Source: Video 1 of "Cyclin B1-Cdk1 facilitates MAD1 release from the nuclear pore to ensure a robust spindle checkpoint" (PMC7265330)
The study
The authors ask how cyclin B1-Cdk1, the main mitotic kinase, is directed to particular places as human cells enter mitosis, and how it relates to the spindle checkpoint proteins MAD1 and MAD2. They film living, gene-edited RPE1 cells (diploid retinal pigment epithelial cells) and compare parental cells with clones carrying a MAD1 point mutation.

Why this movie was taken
It is the parental control, with wild-type MAD1 and no drug mentioned in the caption. One allele of cyclin B1 is tagged with Venus (yellow fluorescent protein) and one allele of MAD2 with Ruby (red fluorescent protein), so brightness reports where each protein is. Three panels show the same field: left, cyclin B1-Venus (grey); middle, Ruby-MAD2 (grey); right, merge with cyclin B1 green and MAD2 red. Spinning disk confocal, one image every 2 min; the printed clock (h:min:s) runs from 00:00:00 to 00:49:59. No scale bar is given. The round play-button symbol at upper right is an overlay, not part of the cell.

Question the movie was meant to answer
Where are cyclin B1 and MAD2 in a parental cell over the course of mitotic entry, and do their distributions overlap at any time?

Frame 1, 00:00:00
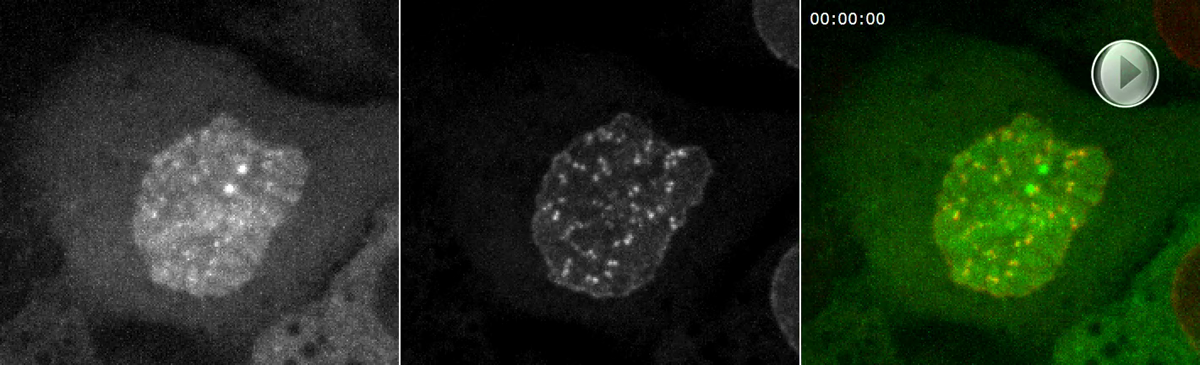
Cyclin B1 activates Cdk1 and gives it much of its spatial address. It builds up in the cytoplasm during G2, then moves rapidly into the nucleus in prophase, as Cdk1 activity drives chromosome condensation and nuclear envelope breakdown. MAD1 holds MAD2 at nuclear pores in interphase and at unattached kinetochores in mitosis, where MAD2 is converted into the form that inhibits the APC/C and so protects cyclin B1 from destruction. The experiment asks whether the kinase and this checkpoint machinery meet as the cell enters mitosis, here with normal MAD1.

The central cell is already in late prophase: cyclin B1 is nearly twice as bright in the nucleus as in the nearby cytoplasm, while MAD2 still outlines a continuous, lobed nuclear rim, so the envelope appears largely intact. MAD2 also marks many small foci, some paired, as expected of sister kinetochores; they have recruited it before breakdown. About half of them stand out in cyclin B1 too, so the two proteins already overlap there. At the rim, cyclin B1 forms no separate peak above the nuclear pool, so this image cannot say whether it also joins MAD2 at the pores. Cyclin B1 alone fills two brighter, closely spaced spots, most likely the centrosomes lying over or under the nucleus. The neighbours at the edge look like interphase cells, with MAD2 on the nuclear rim and, in the lower one, cyclin B1 mainly cytoplasmic.

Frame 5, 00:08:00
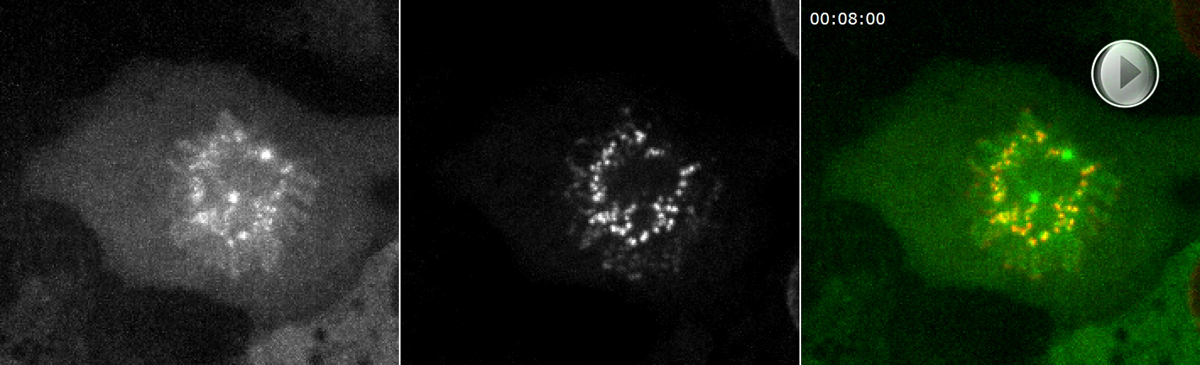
The nuclear envelope breaks down and the cell enters prometaphase. MAD2's rim becomes patchy by about 2 min, and by 4 min it survives only as lobed outlines around the protruding chromosome arms; fainter outlines of this kind remain at 08:00, probably envelope remnants still carrying pore proteins. The diffuse nuclear cyclin B1 meanwhile evens out with the cytoplasm, leaving mainly the pool bound to structures. That pool coats finger-like chromosome arms and concentrates at kinetochores.

MAD2 foci brighten, as expected when unattached kinetochores recruit more MAD1-MAD2, probably including molecules freed from the pores. Cyclin B1 at these foci rises by about a third as well, so the overlap outlasts the envelope and strengthens.

The two cyclin B1-only spots more than double their separation, strengthening their identification as centrosomes. Kinetochores gather into a ring with arms pointing outward, resembling the prometaphase rosette described in other human-cell work, where kinetochores sit mainly on the sides of microtubules and usually both sisters keep MAD2 (PMC5832872). Microtubules are unlabelled, so the spindle is inferred. Persistently bright MAD2 suggests that many kinetochores still lack stable attachments. The cell margin also draws in, consistent with early mitotic rounding.

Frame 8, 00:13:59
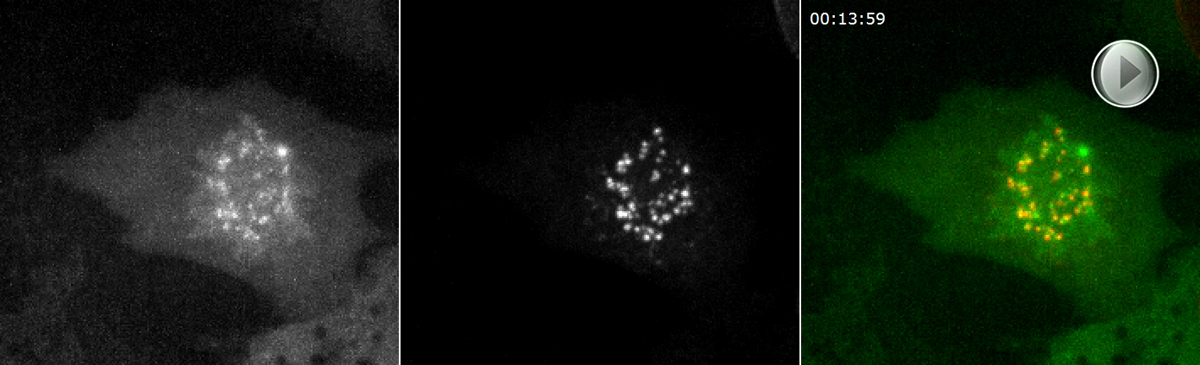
The cell is still in prometaphase, building its spindle while the checkpoint stays on. The centrosomes keep moving apart, by nearly a third at 11:59, the last time both are distinct. One stays bright at the edge of the kinetochore group, while the other dims among kinetochores on the opposite side, perhaps by leaving the focal plane. The kinetochore ring tightens and its centre begins to fill with foci, probably because microtubules are capturing kinetochores and drawing them between the poles. The ring itself persists, and no metaphase plate has formed.

Around 11:59, a thin streak carrying both cyclin B1 and MAD2 points toward the bright centrosome. Foci lie in much the same place 2 min before and after, so a stretched or fast-moving kinetochore pair seems likelier than checkpoint cargo carried by dynein, although one frame cannot settle it.

Most kinetochores keep strong MAD2, so many probably lack mature attachments. Cyclin B1 at these kinetochores reaches its highest level of the movie at 11:59 to 13:59, standing out at about seven in ten MAD2 foci, so the overlap is now at its peak. Cyclin B1 on chromosome arms becomes less distinct, but the cytoplasmic pool shows no steep fall, consistent with a restrained APC/C. The cell margin keeps retracting.

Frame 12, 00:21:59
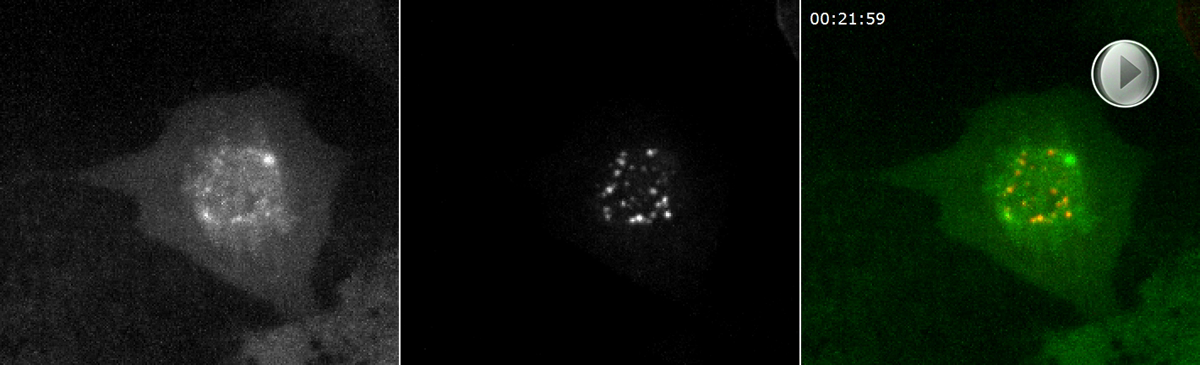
The cell is partway through satisfying its checkpoint: kinetochores are losing MAD2 one by one, as expected when microtubules attach and MAD1-MAD2 leaves, partly by dynein stripping. MAD2 foci drop from about 40 to the low twenties. Many between the poles become faint while several at the periphery stay bright, a difference that uniform bleaching would not produce, though some foci may have left the focal plane.

The second centrosome reappears by about 20 min opposite the first, supporting the idea that it had only left focus. Cyclin B1 now faintly fills the region between these poles, probably on spindle microtubules. The ring outline is still recognisable, and no metaphase plate has formed.

Cyclin B1 at the kinetochores that keep MAD2 falls by about a third, but a neighbouring cell dims by about a fifth over the same time, so bleaching accounts for much of this. It still stands out at about three quarters of the MAD2 foci, and most at the brightest ones, so the overlap is weaker rather than rarer. Its cytoplasmic pool shows no collapse, so the remaining MAD2-positive kinetochores probably still restrain the APC/C. The cell keeps rounding, leaving a tapered extension.

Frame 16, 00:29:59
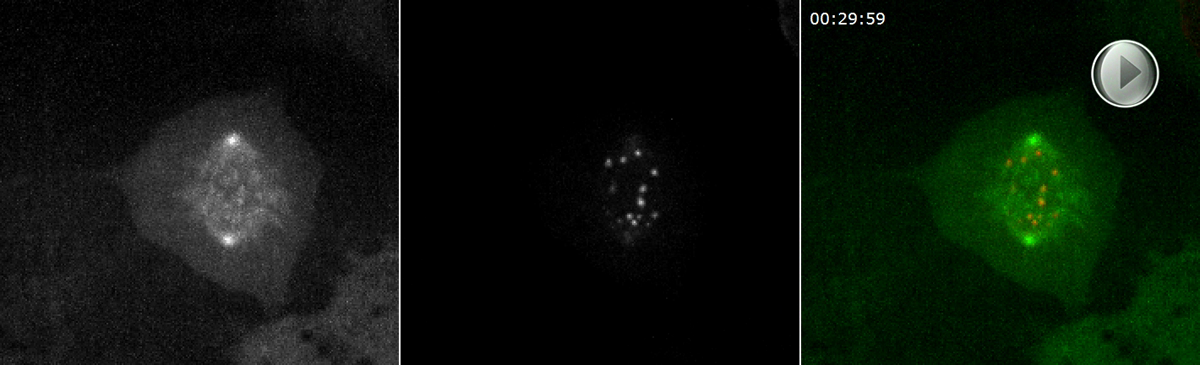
The cell now has a clearly bipolar spindle but has not yet satisfied its checkpoint. The second centrosome dims again, then returns sharply by 27:59, making its identity firmer than at 21:59. The axis between the poles rotates by roughly 45 degrees in view and lengthens by about a fifth, and cyclin B1 fills a spindle-shaped region between them, probably on microtubules. Streaks of cyclin B1 also reach outward near the spindle's middle, perhaps chromosome arms or microtubule bundles.

MAD2-positive kinetochores keep falling in number, leaving about a dozen clear foci, while those that remain are on average nearly as bright as before. This fits kinetochores switching off one at a time rather than all fading together. The survivors are spread along the spindle and toward both poles, so alignment is incomplete. Faint MAD2 haze now appears beside the poles, which would fit dynein stripping checkpoint proteins from attached kinetochores.

Cyclin B1 is now weak at the MAD2 foci but still stands out at about six in ten, so the overlap is reduced without being lost, while cyclin B1 remains strong at the centrosomes. Its cytoplasmic pool still has not collapsed, so the remaining kinetochores probably still hold back the APC/C. The cell's tapered extension largely withdraws.

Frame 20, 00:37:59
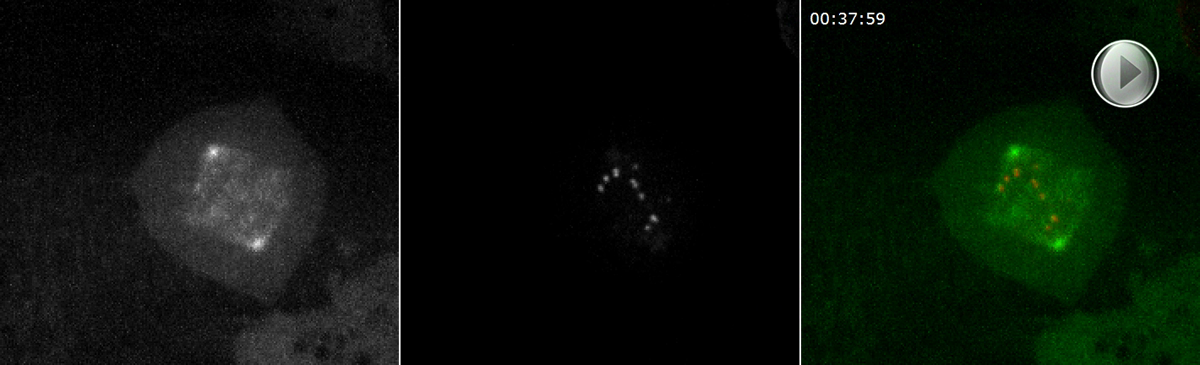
The spindle has reached a steady length and is now turning while the last chromosomes keep the checkpoint on. Pole separation barely changes, but the axis swings by roughly 20 degrees between 31:59 and 33:59, then rocks back and forward. Dynein pulling on astral microtubules from the cortex could do this, although neither is labelled.

MAD2-positive kinetochores fall from about a dozen to about nine. The loss is mostly at one end, where the cluster shrinks to about two, while an arc near the other pole persists. These are probably chromosomes still lacking proper bipolar attachment. From about 34 min, diffuse cyclin B1 gathers across the spindle's middle, roughly perpendicular to its axis and largely without MAD2. By 37:59 it is about a sixth brighter than the spindle on either side, perhaps aligned chromosomes forming a plate.

Cyclin B1 remains weakly detectable at most of the MAD2-positive kinetochores, so overlap is low but not gone. Its cytoplasmic pool shows no abrupt fall, consistent with a still-restrained APC/C.

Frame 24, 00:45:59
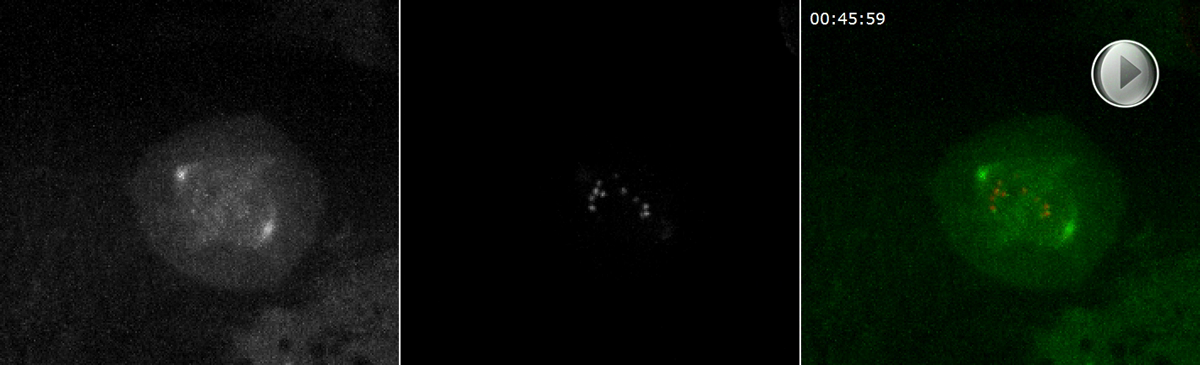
The cell has gathered many chromosomes into a probable metaphase plate, but a minority between plate and poles still keeps the checkpoint active. From 39:59 to 45:59, cyclin B1 marks a diffuse band across the spindle's middle, nearly free of MAD2 and about a fifth brighter than the spindle on either side, which strengthens the earlier plate interpretation.

MAD2 stops declining: nine or ten foci remain, chiefly in clusters about a quarter of the spindle's length from each pole. Their arrangement changes little and turns with the spindle, so these are probably the same kinetochores persisting rather than new ones switching on. They probably belong to unaligned chromosomes lacking stable bipolar attachment.

The spindle swings another 30 degrees or so, mostly after 39:59, at nearly constant length; the plate band turns with it, as in a coherent spindle. The cell becomes rounder.

Cyclin B1 still forms weak puncta at about two thirds of the MAD2-positive kinetochores up to 43:59, but at 45:59 only a few stand out, perhaps through focus. Its cytoplasmic signal dims slightly, but so does the neighbour's, favouring bleaching over APC/C-driven destruction.

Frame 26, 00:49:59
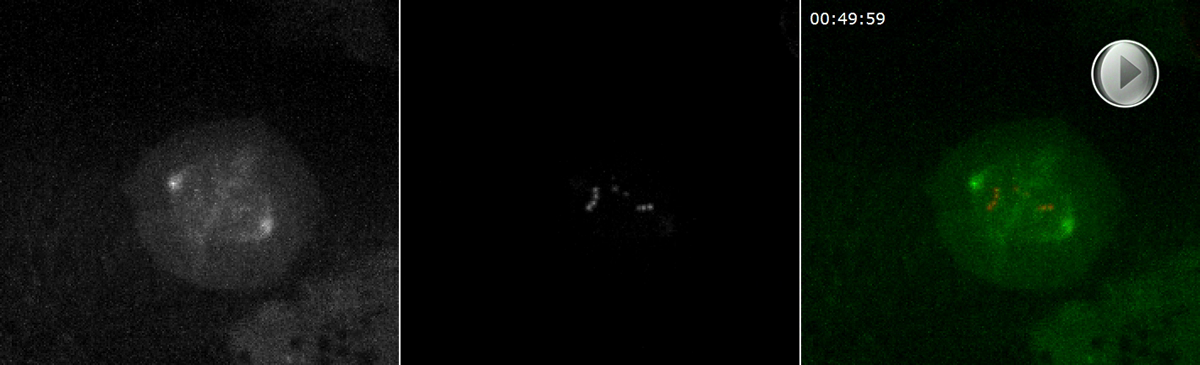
The checkpoint is still unsatisfied when the movie ends, with the cell in late prometaphase: most chromosomes are probably aligned, but a few remain between the plate and each pole. The cyclin B1 band persists across the spindle's middle, supporting its reading as a plate. MAD2 still marks about nine kinetochores. Those near one pole settle from a loose cluster into a short chain lying across the spindle, about three near the other line up along its axis, and two fainter ones remain between them. Their number has hardly changed since about 38 min, so no further chromosomes have clearly satisfied the checkpoint.

The spindle turns only about 10 degrees more at nearly constant length, with no sister separation. Faint MAD2 near the poles remains compatible with stripping. Cyclin B1 stays at the poles and in the cytoplasm, as expected if these few kinetochores still restrain the APC/C.

Cyclin B1 at the MAD2 foci is weak but not gone: after the dip at 45:59 it again stands out at more than half of them. In this cell the overlap began in late prophase, grew to a peak at about 12 to 14 min, then weakened until about 30 min and afterwards changed little beyond the general dimming.

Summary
Cyclin B1-Cdk1 drives mitotic entry, while MAD2 at unattached kinetochores restrains the APC/C and so protects cyclin B1 until chromosomes attach. At 00:00 the cell is in late prophase, with cyclin B1 concentrated in the nucleus and MAD2 on both the nuclear rim and the kinetochores. The envelope breaks down from about 2 min, and by 08:00 cyclin B1 marks chromosome arms, kinetochores and centrosomes, while faint MAD2 outlines linger around the arms. At 13:59 MAD2 is bright on a ring of kinetochores, so many probably lack stable attachments, and cyclin B1 there is at its peak. From about 16 to 30 min most of them lose MAD2 as a bipolar spindle forms, probably through microtubule capture. From 30 to 50 min the spindle keeps a nearly constant length and turns, and cyclin B1 suggests a plate across its middle from about 34 to 36 min. About nine kinetochores hold MAD2 from about 38 min to the end at 49:59. Cyclin B1 dims only gradually, as does a neighbour, so bleaching is likelier than destruction. The cell rounds up but does not reach anaphase.

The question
The distributions overlap chiefly at kinetochores, and most strongly early. Cyclin B1 stands out at about half of the MAD2 foci at 00:00, before envelope breakdown, and at about seven in ten at 13:59, when its level there is highest. By 29:59 it is weak at these foci but still detectable at more than half, and with a dip at 45:59 this holds to 49:59. Elsewhere they mostly differ: cyclin B1 is strong at the centrosomes, where MAD2 is at most a faint haze, and fills the nucleoplasm, then the cytoplasm, the spindle and probably chromosome arms. MAD2 lines the nuclear rim; the nuclear cyclin B1 pool reaches that rim, so sharing at the pores can be neither shown nor excluded here. The movie answers the question clearly for kinetochores in early mitosis and partly for later, when bleaching and focus weaken the cyclin B1 signal. It shows one cell, without anaphase, and co-localization does not prove binding or dependence on MAD1. Other work finds that cyclin B1 binds MAD1 and is lost from kinetochores on attachment (PMC6446853, PMC7298293).

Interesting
1. Cyclin B1 at kinetochores that keep MAD2 falls by about half from 14 to 30 min, while MAD2 on those foci changes little. Cyclin B1 may start leaving its kinetochore site before MAD2 does. Confidence is low to moderate: allowing for the neighbour's dimming, the fall is only about a third, and the brightest MAD2 foci were saturated early. Bleach-corrected tracking of single kinetochores with a constitutive marker, plus nocodazole, would test whether attachment triggers each loss.

2. A few kinetochores between the plate and each pole keep MAD2 to 49:59, more than 45 min after breakdown, in a pattern that turns with the spindle. In the study's two MAD1-mutant movies, kinetochore MAD2 and cyclin B1 are gone by a similar time. The chromosomes may be slow to congress, or light damage may have delayed the cell; with normal MAD1 a stronger checkpoint would wait for them. Persistence is clear but the cause is uncertain. Labelled DNA and CENP-E, lower light doses and longer filming would help.

3. The spindle turns nearly 70 degrees between 29:59 and 49:59 at nearly constant length. Cortical dynein could be searching for an orientation set by the cell's earlier shape. The turn is clear but the mechanism is a guess; depleting LGN or NuMA, or plating cells on micropatterns, would test it.

